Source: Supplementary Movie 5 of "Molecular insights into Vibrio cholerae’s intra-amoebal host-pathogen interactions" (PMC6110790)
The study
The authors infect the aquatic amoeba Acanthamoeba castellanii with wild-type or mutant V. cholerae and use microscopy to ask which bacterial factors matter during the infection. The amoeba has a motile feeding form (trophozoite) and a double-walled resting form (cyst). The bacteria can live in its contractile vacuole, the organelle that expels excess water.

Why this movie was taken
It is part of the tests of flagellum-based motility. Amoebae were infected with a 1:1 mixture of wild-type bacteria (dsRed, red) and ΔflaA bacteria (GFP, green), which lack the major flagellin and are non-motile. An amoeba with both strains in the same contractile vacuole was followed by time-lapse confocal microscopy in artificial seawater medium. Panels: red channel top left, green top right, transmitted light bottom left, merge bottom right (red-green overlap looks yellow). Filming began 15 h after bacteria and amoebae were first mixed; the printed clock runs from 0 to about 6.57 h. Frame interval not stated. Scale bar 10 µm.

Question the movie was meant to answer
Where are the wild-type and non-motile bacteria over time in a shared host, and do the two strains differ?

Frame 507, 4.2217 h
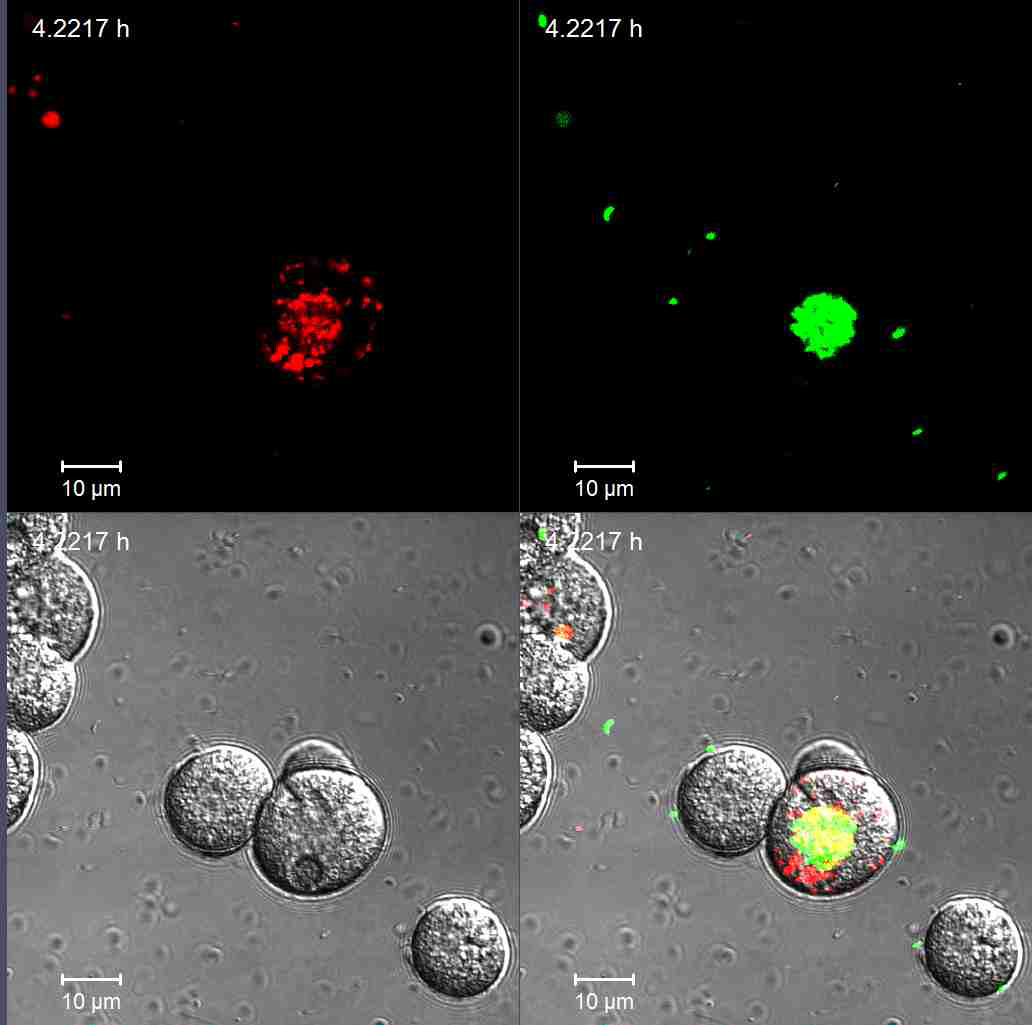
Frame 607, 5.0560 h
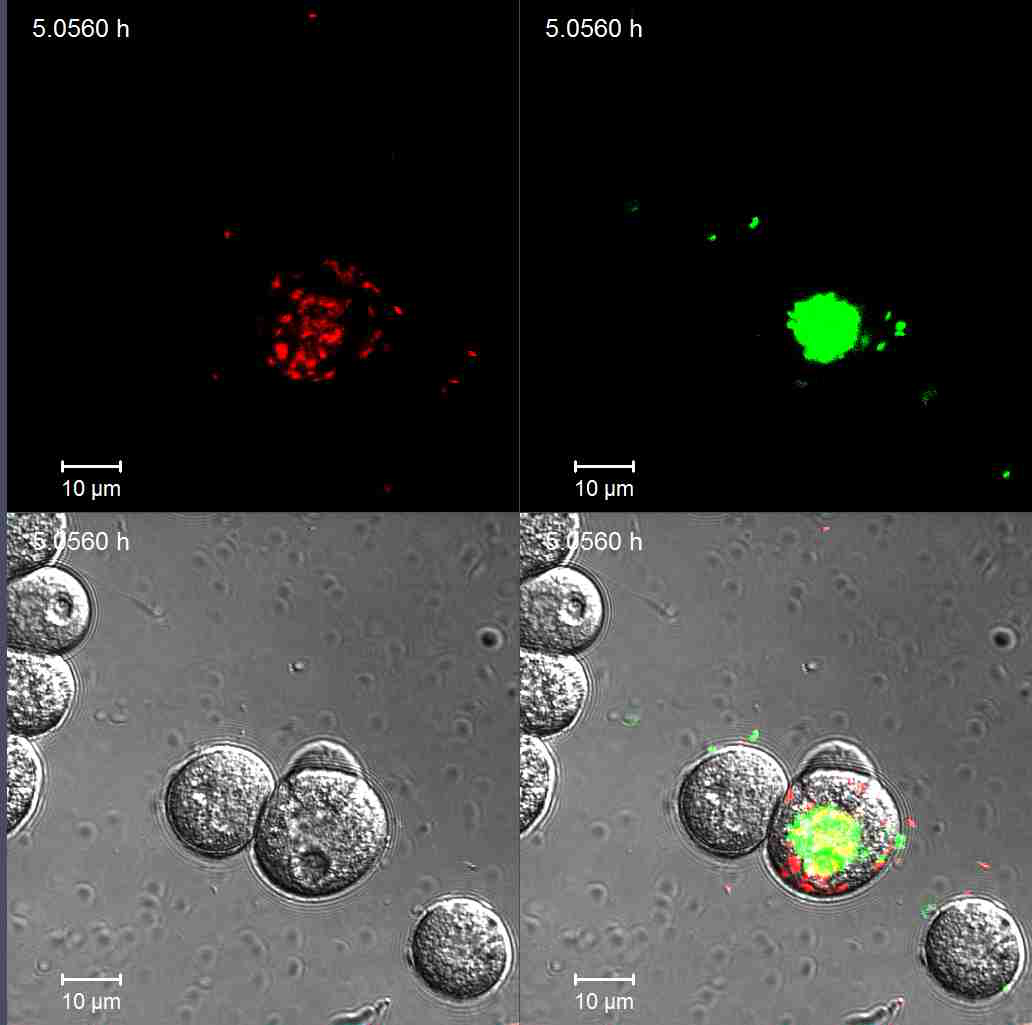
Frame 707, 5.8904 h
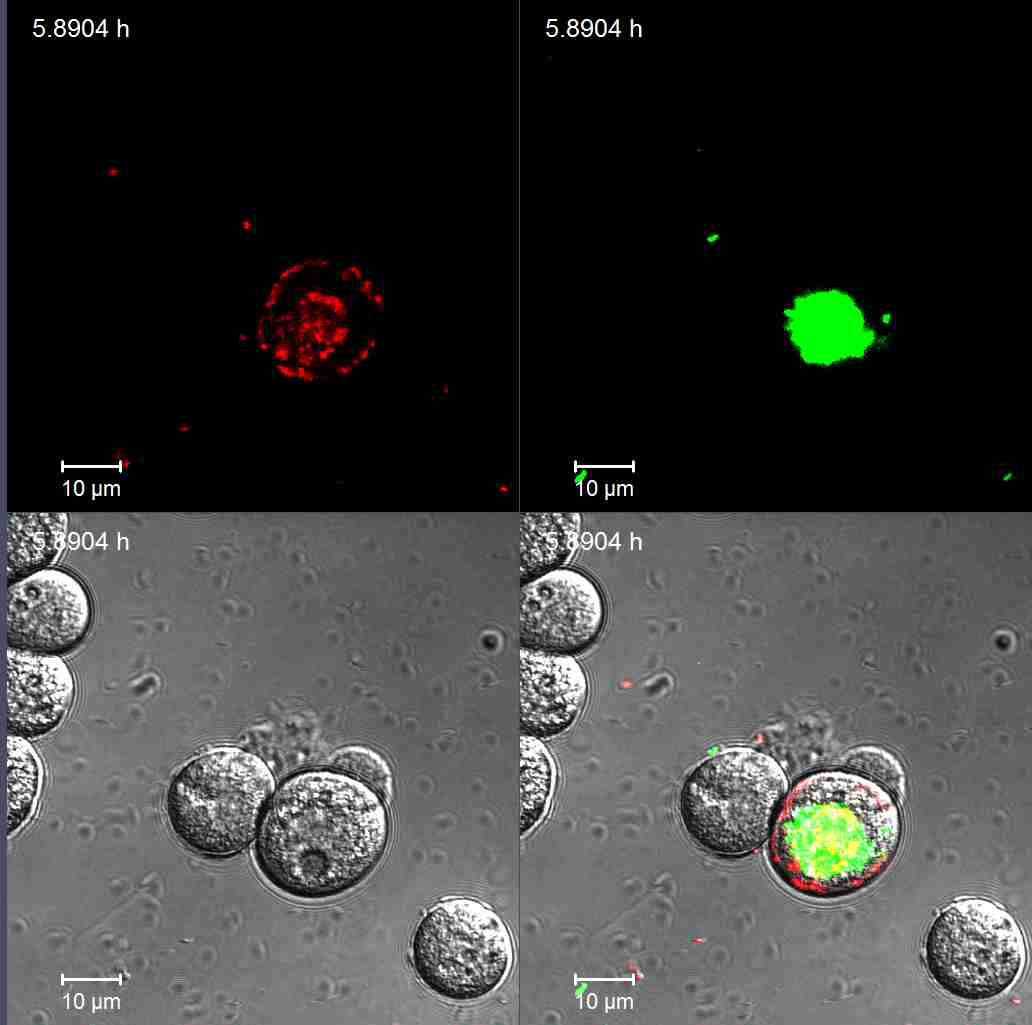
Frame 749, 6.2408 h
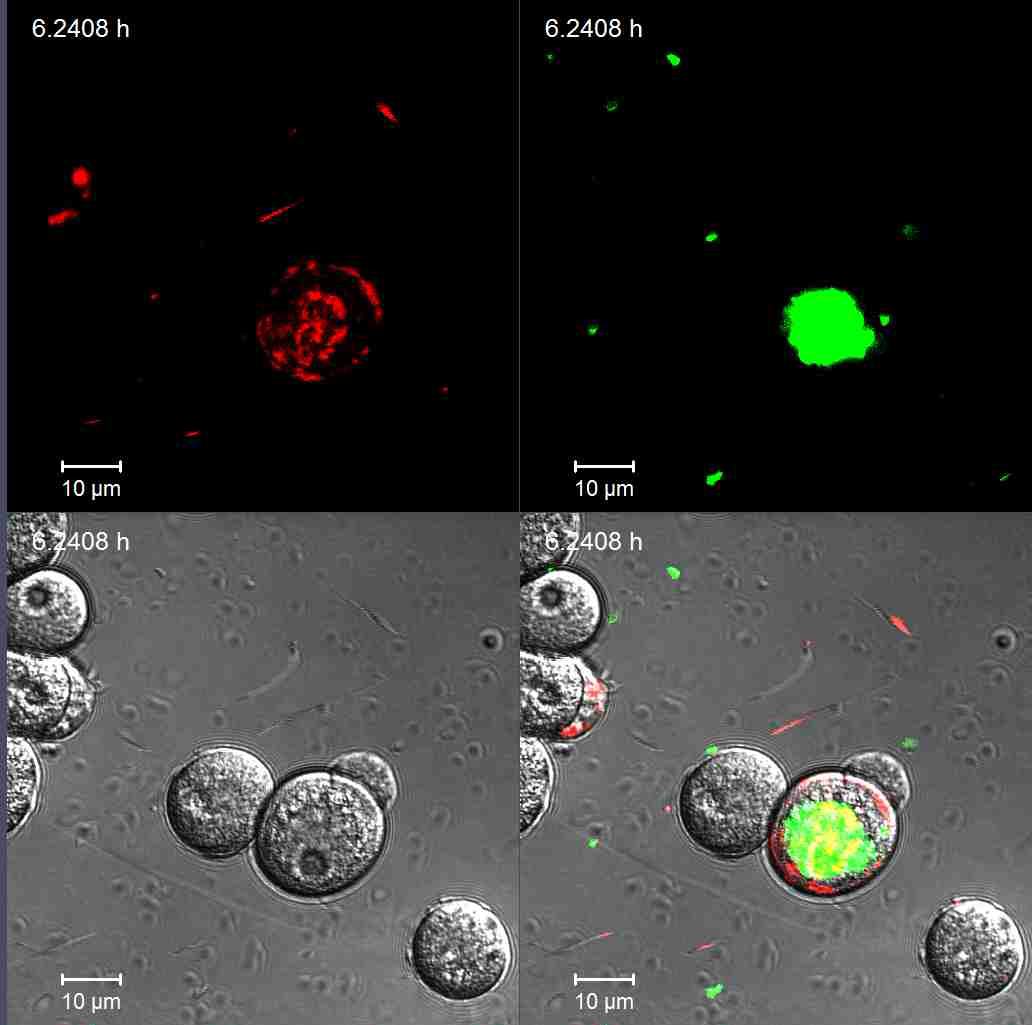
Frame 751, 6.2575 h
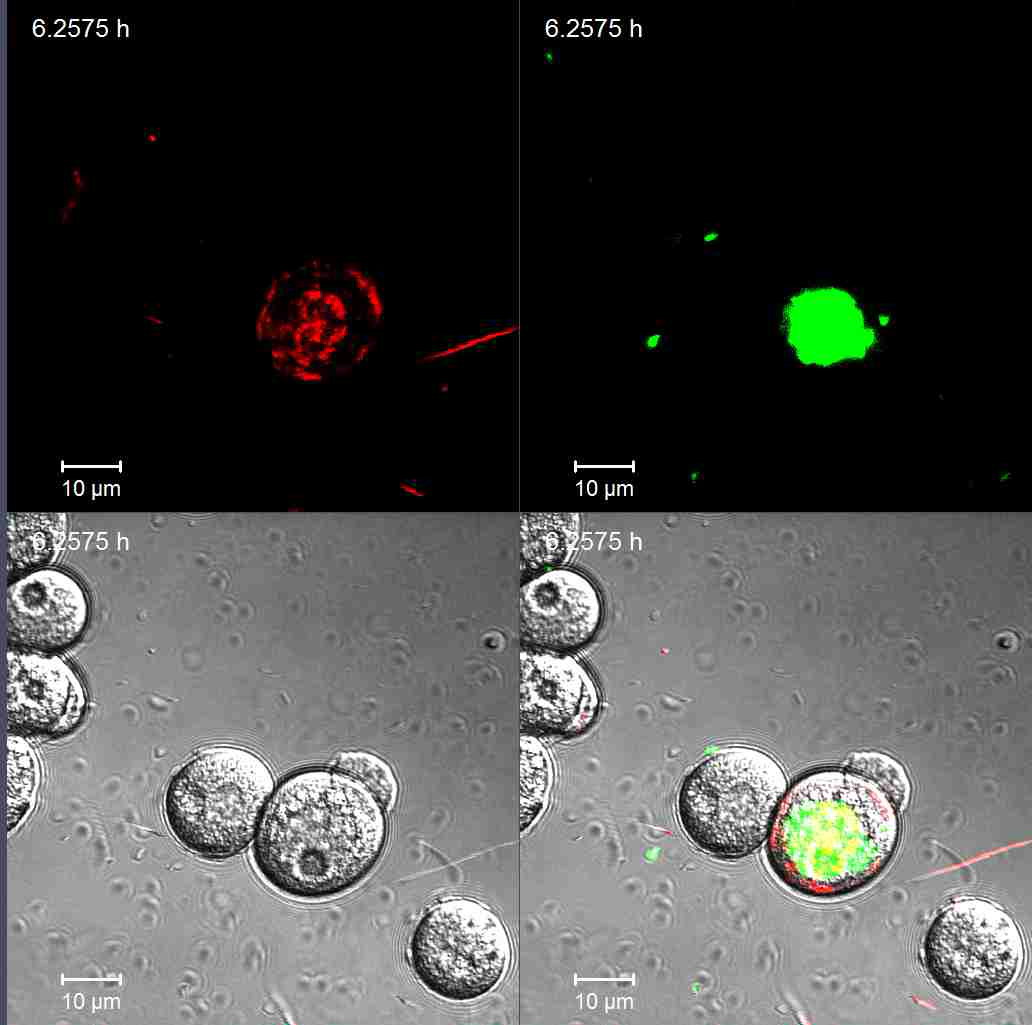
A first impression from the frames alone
The bacterial load expands only after vacuole rupture, as if cytoplasmic access lifts a growth limit. Seen: for almost 3.9 h the intact vacuole shows no net enlargement (11 µm, then 9 µm, then 10.5 µm). After rupture the ΔflaA mass widens steadily from about 10.5 µm at 4.22 h to about 14 µm at 6.54 h and its internal gaps fill. Inference: that is about 1.8 times the area, or up to 2.4 times the volume if the widening is equal in all directions, so roughly one doubling. The non-motile strain left behind could gain nutrients or space from the rupture without escaping. Loosening, flattening, a focal shift or brighter saturated GFP could mimic growth.

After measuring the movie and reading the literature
Stranded cholera bacteria expand after their vacuole bursts
In the single amoeba cyst filmed, the non-motile cholera bacteria left behind when their vacuole burst formed a clump 1.5 to 1.8 times larger in cross-section and at least four times brighter about 2.5 hours later, which fits renewed growth but does not show that the intact vacuole had been limiting it.

What is missing comes first: one host, one plane, no cell counts, no unruptured control.

Two Vibrio cholerae strains share a contractile vacuole in an amoeba that encysts during filming. At about 3.88 h the vacuole bursts; motile red bacteria spread through the cyst and non-motile green ones stay as a clump. The reader saw that clump widen.

The widening is real in 1 of 1 host. The section grows from about 80 µm² after rupture to 146 µm² at 6.54 h, at every threshold, without edge blurring. Movie 5 is saturated in green, so I used Movies 6 and 7, less saturated clips of the same host with matching green display inside the mass. From about 4.07 to 6.57 h the peak-normalised envelope grows 1.54 to 1.71-fold, allowing for clipping, and total green at least 4.4-fold. A bacterium fixed on the next cyst is no brighter at the start of Movie 7, so gain is an unlikely cause; it dims later, which leaves room for a focus or position change.

Growth, with more GFP per cell, is the best reading. Passive swelling should not multiply total green fourfold, and brightening alone should not widen a normalised envelope. But my first claim that the clump packs more tightly does not survive: late peaks are clipped, and the fill could have risen or fallen. Around the burst itself the clump loosens and dims, so growth is not immediate. Flattening or a depth shift remains possible.

The causal idea, that cytosol lifts a growth limit, is untested, and several measurements speak against it. The upturn begins about 0.4 h before the burst, as the intact vacuole swells from 54 to 69 µm²; the area then holds near 80 µm² to about 4.3 h before the long climb. Earlier, the vacuole shrank during encystment, which could hide growth. Escaped wild-type cells show no comparable rise in the section, though their motion and dsRed make this a weak test. The authors report that bacteria grow very efficiently within the vacuole.

The paper says bacteria proliferate further in the cyst cytosol, and Fig. 6c shows the larger mass without comment. It does not measure growth of the stranded mutant. Related work shows Salmonella replicating more in cytosol and Vibrio biofilms expanding by swelling plus growth. What is left as new is one measured case. Unsaturated z-stacks with cell counts in ruptured and intact hosts would decide.

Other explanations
1. Pre-rupture vacuole swelling, probably osmotic: favoured (0.8) for the 3.5–4.0 h rise (54 to 80 µm²); does not explain 4.3–6.5 h.
2. GFP brightening without growth: contributes (0.6). Alone it must also explain an envelope ×1.54–1.71 after peak normalisation over assumed peaks up to 550: 0.1 alone.
3. Matrix swelling or loosening after release: fits the first 0.25 h, when the clump dims and opens. Cannot alone raise total green fourfold: 0.05 alone; with brightening (no division) 0.1.
4. Flattening or z-shift to a larger section: not excluded. Register is steady and the rise is smooth, but the fixed bacterium dims late and one small window's sharpness rises to 1.50: 0.1.
5. Saturation or gain change: rejected as sole cause by matched display and the fixed bacterium at the start of Movie 7.
6. Elapsed time or host decline rather than rupture triggers growth: not excluded, no unruptured control.

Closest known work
Nearest, opened: PMC6110790 (source) states that V. cholerae proliferates in the cyst cytosol after rupture. Left as new: measured expansion and brightening of the stranded non-motile clump, in 1 host.
PMC5569112 (opened at passages): V. cholerae matrix osmotic pressure expands colonies by swelling plus growth (+16% diameter swelling only, +38% with growth); speculates about the amoebal vacuole, no amoebae imaged.
PMC3374820 (opened at passages): Salmonella replicates more in cytosol than vacuole, single-cell imaging; different bacterium and host, many cells.
PMC8432900 (abstract only): epithelial cytosol more permissive than the Salmonella vacuole.
Van der Henst et al. 2016 ISME J: not found in the searches, not opened; it may already show growth after rupture.

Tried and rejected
Packing increase (fill 0.88 to 0.98): withdrawn, since it used a clipped peak; recomputed in a check it may rise or fall. Movie 5 intensity as a growth measure: rejected, saturated. External-cell intensity distribution as calibrator: rejected, mixed population. Frame matching of clips by transmitted light failed; green plus red correlation gave consistent offsets. Red compared between Movies 6 and 7: rejected, different display mapping. Cell counting: not attempted, single cells are unresolved in the saturated late mass. The late red flood outside the cyst was not analysed; its source was not established here.

